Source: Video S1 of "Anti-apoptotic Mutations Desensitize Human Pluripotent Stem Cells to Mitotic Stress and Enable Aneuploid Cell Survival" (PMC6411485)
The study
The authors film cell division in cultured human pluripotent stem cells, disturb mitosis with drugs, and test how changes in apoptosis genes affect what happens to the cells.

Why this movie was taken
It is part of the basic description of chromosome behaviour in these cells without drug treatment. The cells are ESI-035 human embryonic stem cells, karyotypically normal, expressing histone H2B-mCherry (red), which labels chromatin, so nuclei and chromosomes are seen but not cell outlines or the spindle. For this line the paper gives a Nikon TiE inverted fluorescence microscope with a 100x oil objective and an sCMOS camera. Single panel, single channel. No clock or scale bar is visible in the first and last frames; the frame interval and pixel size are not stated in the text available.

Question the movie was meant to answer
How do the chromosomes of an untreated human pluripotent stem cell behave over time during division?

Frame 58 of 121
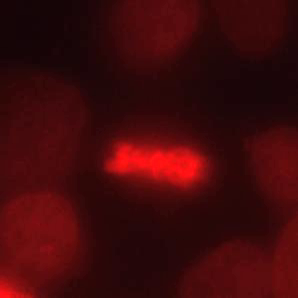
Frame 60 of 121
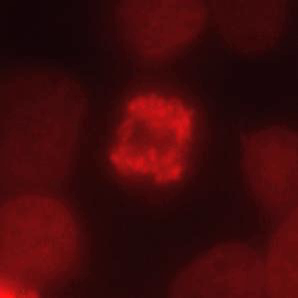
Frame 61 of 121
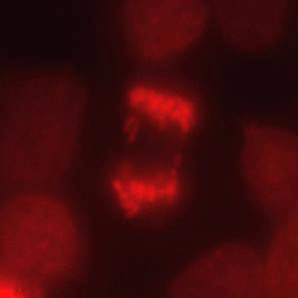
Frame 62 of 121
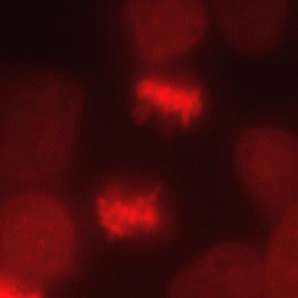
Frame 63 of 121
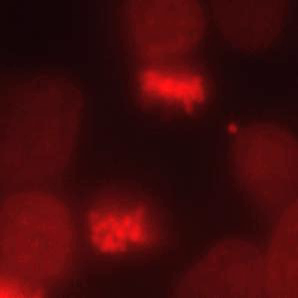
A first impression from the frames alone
The chromosomes lurch toward one pole at anaphase onset, then unequal set movements re-centre the figure. The whole figure shifts along the spindle axis just as the plate broadens, while the neighbours stay almost still. The set on the opposite side then travels farther, bringing the midpoint back. This links a loss of force balance to the time of sister separation. Possible causes are one pole reaching the cortex first, a change in cortical pulling at APC/C activation, or the cell body moving as it elongates. The displacement and partial return are seen; the mechanism is inferred.

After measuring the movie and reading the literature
Chromosomes jump sideways, then re-centre, as they separate
In one of two filmed human stem cells, all the chromosomes shifted toward one side just as they began to separate and their midpoint then came back, but without a view of the cell edge the cause cannot be told.

The boldest part comes with its count: a sideways jump and return of the chromosomes at sister separation is seen in 1 of 2 filmed divisions. Video S2, the only other movie with a testable division, lacks the return, and no test here can reach the cause, because only chromatin is labelled.

In Video S1 the plate sat nearly still on the later division axis in frames 50-56. As it broadened, its centre moved 30 px toward the upper pole in three frames, about 0.3 of a plate length, then came back 22 px by frame 63 and stopped within about 3 px of where the metaphase plate had been. In that cell before anaphase, the largest three-frame displacement was 6.5 px on the same axis, or 13.4 px along the plate's own normal; an out-and-back score was at most 5.3, against 21.8 at anaphase. Neighbouring nuclei moved slightly the other way in the median, though single patches scattered by up to 5 px.

The lower edge of the chromatin first advanced the wrong way, from -122 to -105 px, before the lower set went down 75 px and the upper set up 32 px. Early departure of one set does not explain this; the figure as a whole shifted in projection.

Several results count against a strong reading. The S1 plate had earlier drifted 22.6 px in seven frames along its own normal, without reversing, so the distance is not exceptional; the speed and the reversal are. In S2 the plate moved as far in three metaphase frames (17.1 px) as at anaphase (15.7 px), with no comparable return. Figure 1A shows no clear axial jump by eye, at a spacing too coarse to count.

I favour movement of the spindle within the cell at about 50%. A shift of the cell body (30%) and off-centre tilt (15%) remain open, because no cell edge or depth can be seen. Uneven cortical pulling is an inference; the link to APC/C is only a coincidence in time.

The source paper does not report spindle position in the passages and figures examined. The nearest paper opened, PMC4536468, already says that human spindles are often off-centre at anaphase onset and describes cortical correction in anaphase. The original, Kiyomitsu and Cheeseman 2013, was not open. What is left is one measured excursion at onset: a single new case of known behaviour. A membrane and a pole marker in fast z-stacks would decide it.

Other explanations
1. The cell body shifts or bulges as it elongates and carries the spindle (about 30%). For: crowded colony, a nucleus close to the upper pole whose lower edge looks tapered in frames 59-60 (halo overlap may cause this). Against: neighbours' median step is small and opposite. Not excluded; no cell edge visible.
2. Spindle tilt about an off-centre point, or focus change (about 15%). For: one plane; lower set later looks rounder and turned. Against: rotation about the spindle centre would not move the midpoint or advance the trailing edge by 17 px. Not excluded without depth.
3. Stage drift, splicing or tracking error (about 5%). For: scattered patch steps, threshold failures. Against: median neighbour motion opposite, no repeated frames, same result at 165.
4. Ordinary plate wandering that happens to coincide with anaphase; this overlaps with 1 and the best guess. For: S1 drifted 22.6 px in 7 metaphase frames; S2 moved as far in metaphase as in anaphase. Against: no metaphase window in S1 is as fast or reverses as strongly.

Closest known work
Nearest opened: PMC4536468. It reports that human spindle centres are often off the cell centre at anaphase onset, and describes correction in anaphase by dynein-dependent cortical forces and membrane elongation, citing Kiyomitsu & Cheeseman 2013. Same: human cells, anaphase centring. Differs: its own subject is plate position inside the spindle, with pole markers. Left as new: only a fast out-and-back excursion at onset, in 1 of 2 hES cells.
Kiyomitsu & Cheeseman 2013 (PMC4177044): tried, not open, so whether it shows such an excursion is unknown.
PMC8349555 (opened): mouse ES plates wander widely within the cell in metaphase; differs in species, 3D setting and phase.
PMC6037482 (opened): light-recruited cortical NuMA moves the human spindle and it re-centres after; artificial, and not the natural anaphase onset.
PMC6168559 (opened): spindle migration after anaphase onset in mouse oocytes, one-way and meiotic.
PMC11252449 (opened): centrosome age biases half-spindle size; different quantity.
PMC5192431 (opened): anaphase B review; the passages read do not describe this.

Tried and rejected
Stage drift and repeated frames: not supported. Chance wandering: tested with metaphase windows in both cells; rejected for speed and reversal in S1, not for distance over 7 frames, and not for S2. Cell outline from faint signal: only halo. Phase correlation of neighbours stuck near zero, dropped. Cumulative neighbour tracking hit its limit, replaced. First S1 and S2 scripts failed or were incomplete. Searches for Collins et al. 2012 did not return it.

